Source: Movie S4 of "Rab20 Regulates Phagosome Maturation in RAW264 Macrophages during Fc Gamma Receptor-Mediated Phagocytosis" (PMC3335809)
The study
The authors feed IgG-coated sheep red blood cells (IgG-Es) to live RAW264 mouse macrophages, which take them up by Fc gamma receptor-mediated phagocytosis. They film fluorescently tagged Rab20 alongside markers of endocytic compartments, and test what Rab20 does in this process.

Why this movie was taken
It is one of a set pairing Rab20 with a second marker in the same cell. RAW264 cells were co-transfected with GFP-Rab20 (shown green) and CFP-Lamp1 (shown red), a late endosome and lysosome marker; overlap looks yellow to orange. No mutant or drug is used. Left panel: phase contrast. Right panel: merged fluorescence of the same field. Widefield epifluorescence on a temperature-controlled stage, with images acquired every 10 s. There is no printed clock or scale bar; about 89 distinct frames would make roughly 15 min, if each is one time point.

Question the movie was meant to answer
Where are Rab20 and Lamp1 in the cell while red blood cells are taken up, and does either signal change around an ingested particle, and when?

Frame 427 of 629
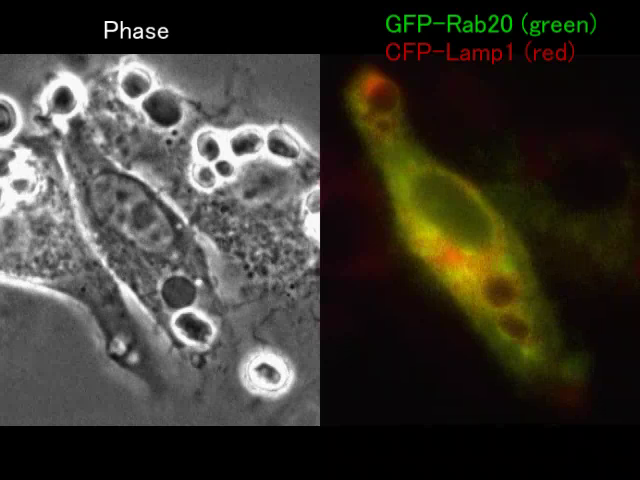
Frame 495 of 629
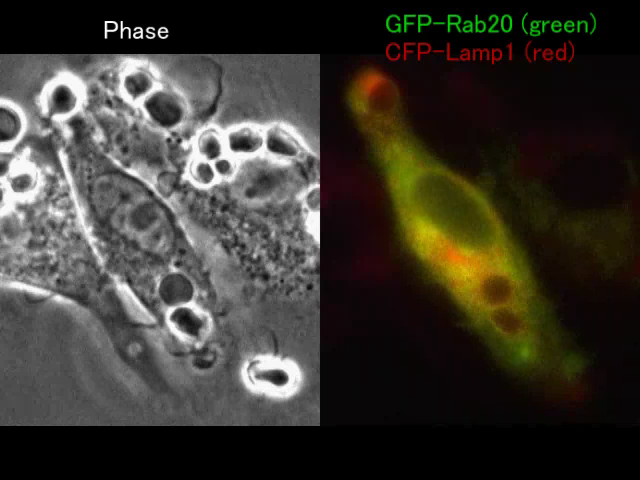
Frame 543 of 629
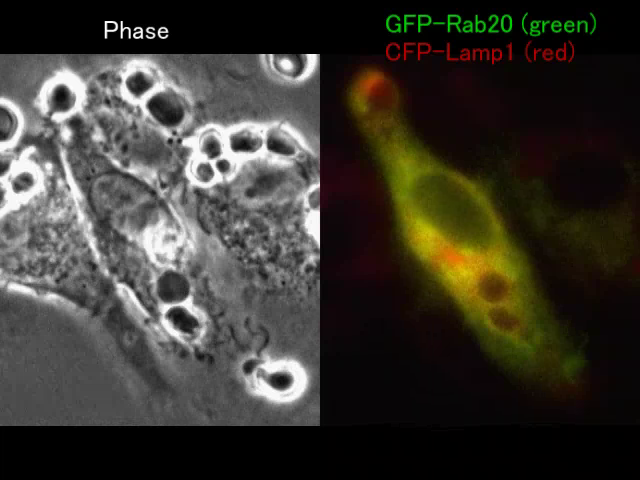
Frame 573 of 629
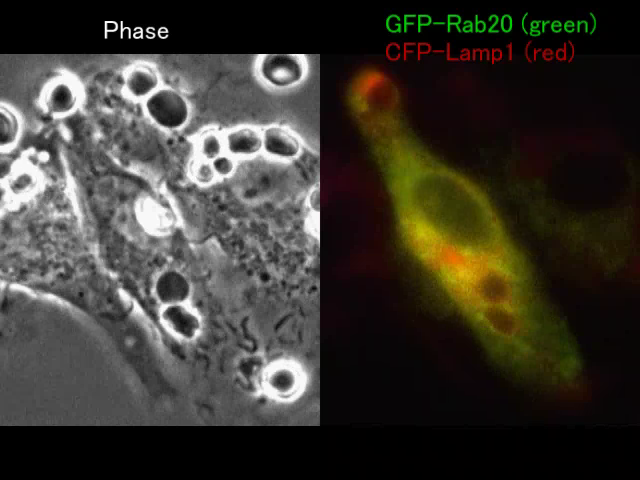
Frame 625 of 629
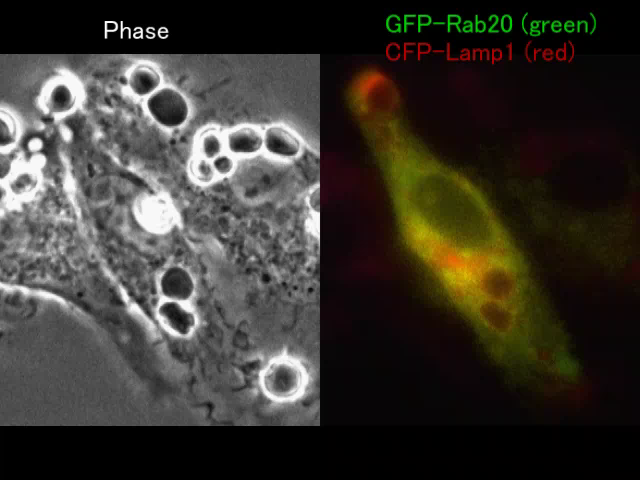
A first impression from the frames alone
Contents of a mature phagosome change in one abrupt step and then stay changed. Seen: the red cell is angular, dark and strongly haloed through frame 393. By frame 411 it is a smooth, round, grey disc with almost no halo, and it stays so to the end, while the touching tail particle keeps its halo and lumpy shape. Established: phase halo depends on the refractive-index step, which falls when concentrated haemoglobin is diluted. Inference: the red cell membrane ruptured, or a shrunken red cell swelled suddenly, inside a phagosome that stayed sealed, because the disc remains sharply bounded and darker than the cytoplasm. Slow digestion would then end in a threshold event. Lysis versus intact swelling is not resolved.

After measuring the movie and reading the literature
Swallowed red cell abruptly rounds, enlarges and pales
One red blood cell held inside a macrophage turned, within about 20 seconds, from a dark angular body into a larger, smooth, paler ball while the particle touching it did not change; why it did so is untested.

What cannot be tested comes first. The movie has no membrane label, no soluble load and no z-stack, so rupture of the red cell, its cause and any role of digestion or Rab20 remain open.

What is seen is one event in one of three measured particles. A red blood cell already inside a Lamp1-bordered phagosome keeps an angular, dark, haloed form for almost seven minutes. Between two images 10 s apart it rounds and enlarges, and by the next it pales: area 737, 858, 920 px; halo 244, 192, 149. The largest earlier two-image area change is 58 px, against 183 px here. The touching particle is flat, and sharpness and background do not jump. In the separate Lamp1 exposure the hole left by the particle deepens and widens while that of the neighbour does not. The Rab20 hole does not widen. It then stays round but shrinks slowly, 920 to 864 px before the disturbed images after frame 505, so 'stays changed' is only partly right. The later halo recovery may be focus, and the later fluorescence recovery is shared by the neighbour, so I do not use them.

The most economical reading is that the contents spread or swelled within a compartment that stayed closed. The fixed Rab20 hole suggests existing space was filled rather than the phagosome growing. Broken membrane and intact re-swelling are about equally likely. Tumbling explains the outline but not the paling; a shift of this particle alone in z is not excluded.

Repeats are few. In S1 one of four followed particles enlarges and loses its halo over several images, but its fluorescence does not confirm it and the final step may include focus change. In S3 none of three changes abruptly and one fades gradually; in S5 none of three does so; S2 was too crowded to count. That is two of thirteen at most, one of them confirmed in two channels. A threshold step is therefore an occasional course, not a rule.

The paper does not discuss the change in the text read. Its Figures 4 and 1 show before and after states without comment; Figures 3, 5 and S2 add nothing on cargo steps. Red cell degradation in phagolysosomes is known. The nearest video study opened concerns amoebae and uptake. What is new is modest: the timing and form of one event.

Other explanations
1. Tumbling of a rigid intact red cell to a broader face, about 15%. For: the upper particle enlarged from 863 to 1081 px (frames 89-117) and kept its halo (208 to 226). Against: the target also paled, lost halo and lost texture.
2. Focus change or the particle alone moving in z, about 10%. Against: neighbour flat, sharpness flat, Lamp1 hole changes. For: no z-stack; a z shift of this particle alone could alter the Lamp1 hole.
3. Haemoglobin escaping to the cytosol through a ruptured phagosome, about 5%. Against: a sharp dark disc persists to the end.
4. Fusion with a fluid vacuole as trigger, about 5%. A small bright spot lies beside the target before and after; no fusion is seen.
'Digestion ends in a threshold event' as a rule is not supported: 2 of 13 particles at most, and one in S3 fades gradually.

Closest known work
Nearest opened: PMC3335809, the source. Its still panels hold the before and after states; left as new are only the timing (two images), the enlargement, the neighbour control and the Lamp1 hole change.
PMC5586347 (opened by keyword passages): marker maturation of phagosomes with IgG-coated and other red cells in fixed cells; states that red cells are degraded in the phagolysosome. Same cargo type; no time-lapse of cargo change in the passages seen.
PMC4066688 (opened by keyword passages): video microscopy and haemoglobin measurement of red cell ingestion by Entamoeba; the passages seen concern uptake and an opsonization-like contact event, not a step inside the vacuole. Different phagocyte.
Not opened, listing only: PMC6753088 and PMC6989145 (acid-triggered MPEG1/perforin-2 pores, a possible untested cause); PMC5432432 (Rab20 and phagosome spaciousness in M. tuberculosis infection).

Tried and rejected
Measurements against my reading:
- S1 fluorescence: at frames 991 to 1001, when phase area rises from 302 to 404 px, the hole floor rises (85.0 to 89.6) and radius changes only within noise (7.6 to 8.3, earlier range 7.6-8.5); no deepening.
- S1 last step at frame 1041 coincides with a change in the neighbour (area 308 to 225 px, halo 217 to 204), so focus may contribute. S1 outlines after the event are irregular.
- Rab20 hole radius in the main movie unchanged.
- Late return of the target fluorescence floors (Lamp1 74 to 82) is not specific: the tail Lamp1 floor also rises (65 to 72). I withdraw it as evidence of reversal.
- Halo recovery overlaps the disturbed period after frame 505.
Also rejected: a first contour run with a wrong seed; the upper particle as a second identical event (halo kept); a Lamp1 or Rab20 burst at the step (rim Lamp1 120 to 125, Rab20 100 to 98, within noise); the pale S1 body near frame 631, which has no dark red cell before it.

